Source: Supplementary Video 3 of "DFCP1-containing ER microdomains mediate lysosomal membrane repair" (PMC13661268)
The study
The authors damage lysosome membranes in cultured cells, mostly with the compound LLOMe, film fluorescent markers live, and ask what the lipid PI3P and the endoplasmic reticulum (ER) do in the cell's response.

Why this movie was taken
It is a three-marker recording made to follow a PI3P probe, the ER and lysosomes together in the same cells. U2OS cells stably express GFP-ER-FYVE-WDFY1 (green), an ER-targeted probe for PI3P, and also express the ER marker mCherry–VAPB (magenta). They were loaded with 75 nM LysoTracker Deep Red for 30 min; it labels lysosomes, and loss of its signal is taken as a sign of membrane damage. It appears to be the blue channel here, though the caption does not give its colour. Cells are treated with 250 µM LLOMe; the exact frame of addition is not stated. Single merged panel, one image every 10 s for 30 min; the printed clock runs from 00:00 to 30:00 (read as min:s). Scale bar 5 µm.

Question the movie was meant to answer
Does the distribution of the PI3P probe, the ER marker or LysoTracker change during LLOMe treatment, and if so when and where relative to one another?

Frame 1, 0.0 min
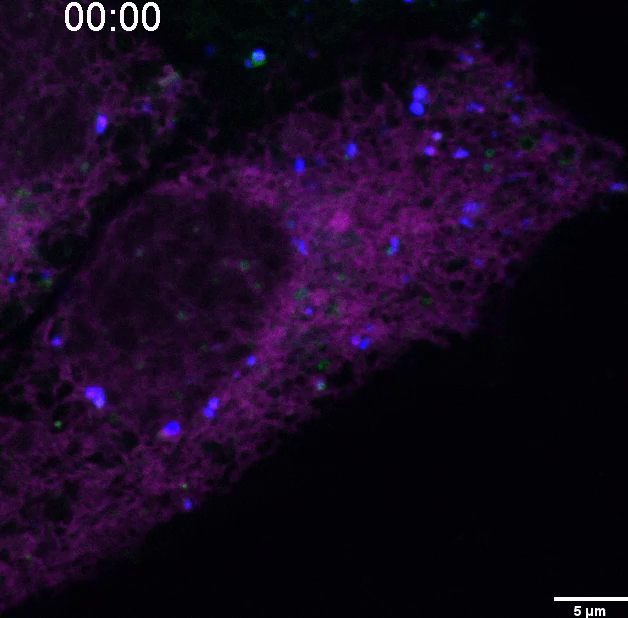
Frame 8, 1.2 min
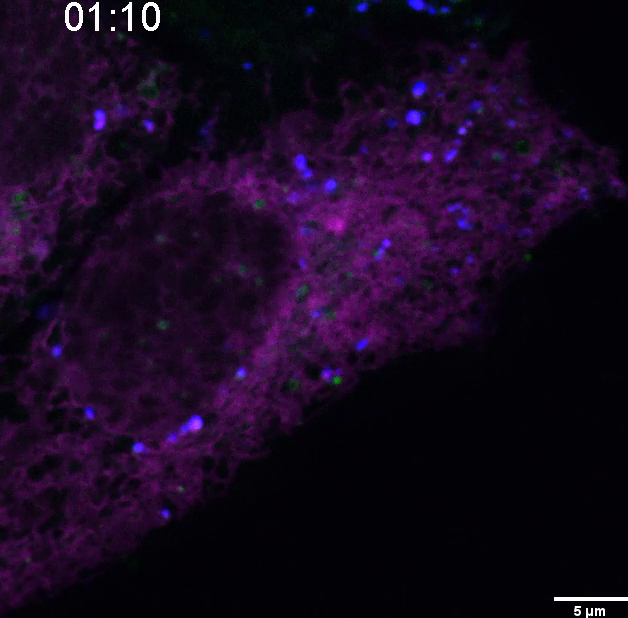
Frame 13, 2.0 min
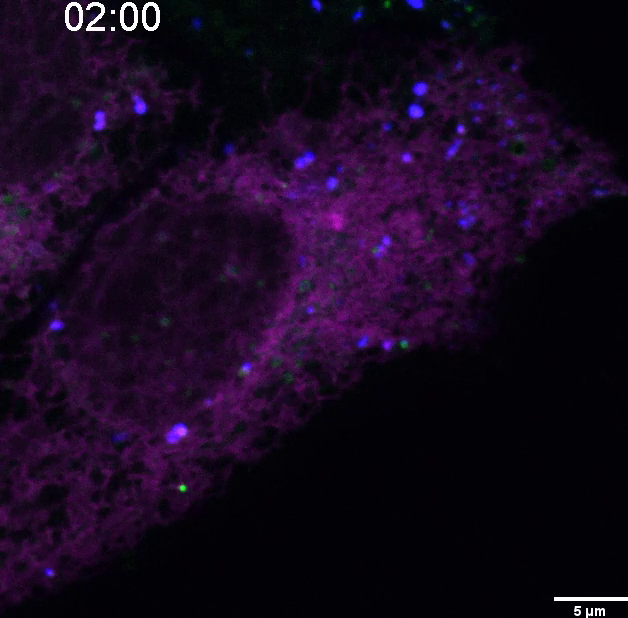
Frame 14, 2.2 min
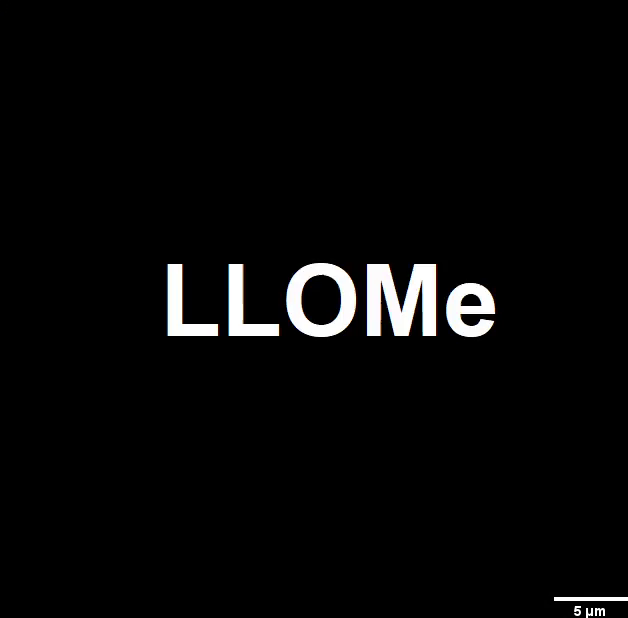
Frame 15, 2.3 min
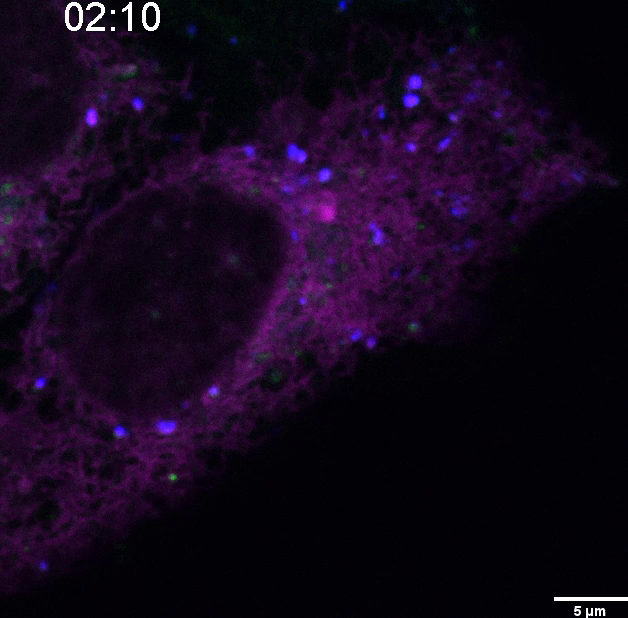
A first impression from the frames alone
MCherry content before damage may predict which lysosomes leak first. Bodies that are mCherry-tinted before or just after the card (the leading row member at the nuclear edge, the neighbour's stationary body, one member of the outer pair) are among the earliest to turn mCherry-rich. Bodies showing almost no mCherry keep LysoTracker longest. If resting mCherry is protease-resistant lumenal VAPB fragment, it would mark degradative, ER-phagy-fed lysosomes rich in the cathepsin C that activates LLOMe (inference). If it is surface ER, existing VAPB contacts would mark the vulnerable lysosomes. Only a few bodies can be followed, so this is a hypothesis.

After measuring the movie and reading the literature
Red-tinted lysosomes do not clearly leak first
In one recording, lysosomes that look reddish before the damaging drug turn red sooner and gain more red, but none of the six reddest was among the first four of sixteen to lose half its acid-tracking dye once clipped pixels were avoided, so the merged picture does not support red as a warning of leakage.

The claim is that lysosomes holding mCherry before LLOMe leak first. The tint is real; the lead in leakage is not supported. The deciding tests, raw channels with a cathepsin readout and an untreated three-marker control, could not be run.

Before the drug, 6 of 16 followed bodies carry 57-118 grey levels of local red and the other ten 3-32. Movie 4's separate panels show that LysoTracker blue holds no red, so this is red-channel signal. The six include the bodies the first reader named: the leading row member, the neighbour's body and the outer pair. Red-tinted bodies become red-dominated sooner (rho -0.63) and gain more red by frames 30-43 (rho +0.72).

Becoming red-dominated is not leaking. A body that starts redder crosses first even if every lysosome behaves alike: common curves give -0.58 over all 16 and -0.84 in the brighter 14, against -0.63 and -0.82 observed. The leading row member crossed at frame 6, before LLOMe. The merge also adds magenta's blue to LysoTracker blue and clips it; 69-91% of core pixels in the named bodies are at or near the limit. Adding red alone can move an apparent half-loss from frame 73 to 19.

Dye half-loss is the direct test. In clipped core pixels the leading member is first, but the overall relation is weak (rho -0.27, p 0.32). At the rim and by area, 0 of 6 red-tinted bodies are among the first four losers; the first four are low-red. An adaptive rim mask gave rho +0.51, p 0.04; fixed masks, run because the adaptive one could delay bright bodies, gave +0.38 to +0.40, p 0.13-0.15. I therefore claim no lead, and no protection either, because red-tinted bodies are also brighter and fixed masks remain partly clipped in four of them.

What the red gain means is untested. It starts before the drug on three bodies while LysoTracker fades, scales with resting red, and appears on bodies where no red reticulum is detectable. Unquenching or lumenal mCherry would fit, as would true ER gain.

Only Movie 4 shares the markers, with one lysosome, so repetition is not testable. The source text averages 55 lysosomes and, in passages read, ranks none by resting mCherry; its figures were not available. PMC12871838 links contact area to damage after treatment.

Verdict: real tint, faster red gain, artefactual inference of leak order in one movie.

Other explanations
1. Resting red marks degradative, cathepsin-C-rich lysosomes that leak first (about 6%). For: red fills the one lysosome of Movie 4; greater red gain. Against: 0 of 6 in the first four; no cathepsin readout.

2. Resting red is surface ER and contacts mark vulnerable lysosomes (about 3%). Against: same dye result. The preprint PMC12871838 links contact to damage after treatment only.

3. Red gain is partly optical or lumenal: LysoTracker Deep Red quenching mCherry, a red photoproduct, or mCherry already inside being revealed. For: gain scales with resting red (+0.72), as unquenching of existing mCherry would predict; it begins before the drug on three bodies; bodies in the top region, where red is at background (3 against 2 in empty field and 65 in main ER), read 71-145 at frames 33-55 against 12 in one pre-drug body, though another, strongly green, already read 57. These are different bodies, not tracks, and processes of the VAPB-bright cell could overlap. Untested; explains red gain, not leak order.

4. Size, brightness or focus confound: small dim bodies fade or defocus first. Rim half-loss also follows initial L (+0.52). Likely source of the positive sign, which I do not read as protection.

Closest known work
Nearest opened: PMC13661268 (source, in passages): same markers and coupling of dye loss with VAPB gain; averages lysosomes, no pre-damage predictor. PMC12871838 (opened in passages, preprint): heterogeneous LLOMe damage, with more ER-lysosome contact area on more damaged lysosomes; scored after treatment. Search listings only, not opened: PMC7224388, PMC11698090, PMC11864615, PMC10136497. Left as new: nothing supported; only the untested idea that resting ER-reporter content predicts leak order, not seen in 7 searches (33 and none further).

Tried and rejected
First tracker caught ER texture. Second swapped row partners, so A, U, P, Q were tracked from hand-placed keypoints; A has drop-outs near frames 28, 38, 65 (median-filtered). U ends at frame 43 and several tracks at 45-53, so late half-losses are censored. Core L rejected for clipped bodies. The variable rim mask, used for my first p 0.04, was biased in principle; fixed masks keep the sign but not significance over all 16 (p 0.13-0.15), so I dropped the claim of a significant reversal. Lookup-table bleed rejected as source of red. First Movie 4 measurement was polluted by separators, redone. My earlier remark that the observed rho exceeded the null was wrong: the matched null is -0.84. Lower-left box totals ignored because bodies leave it.

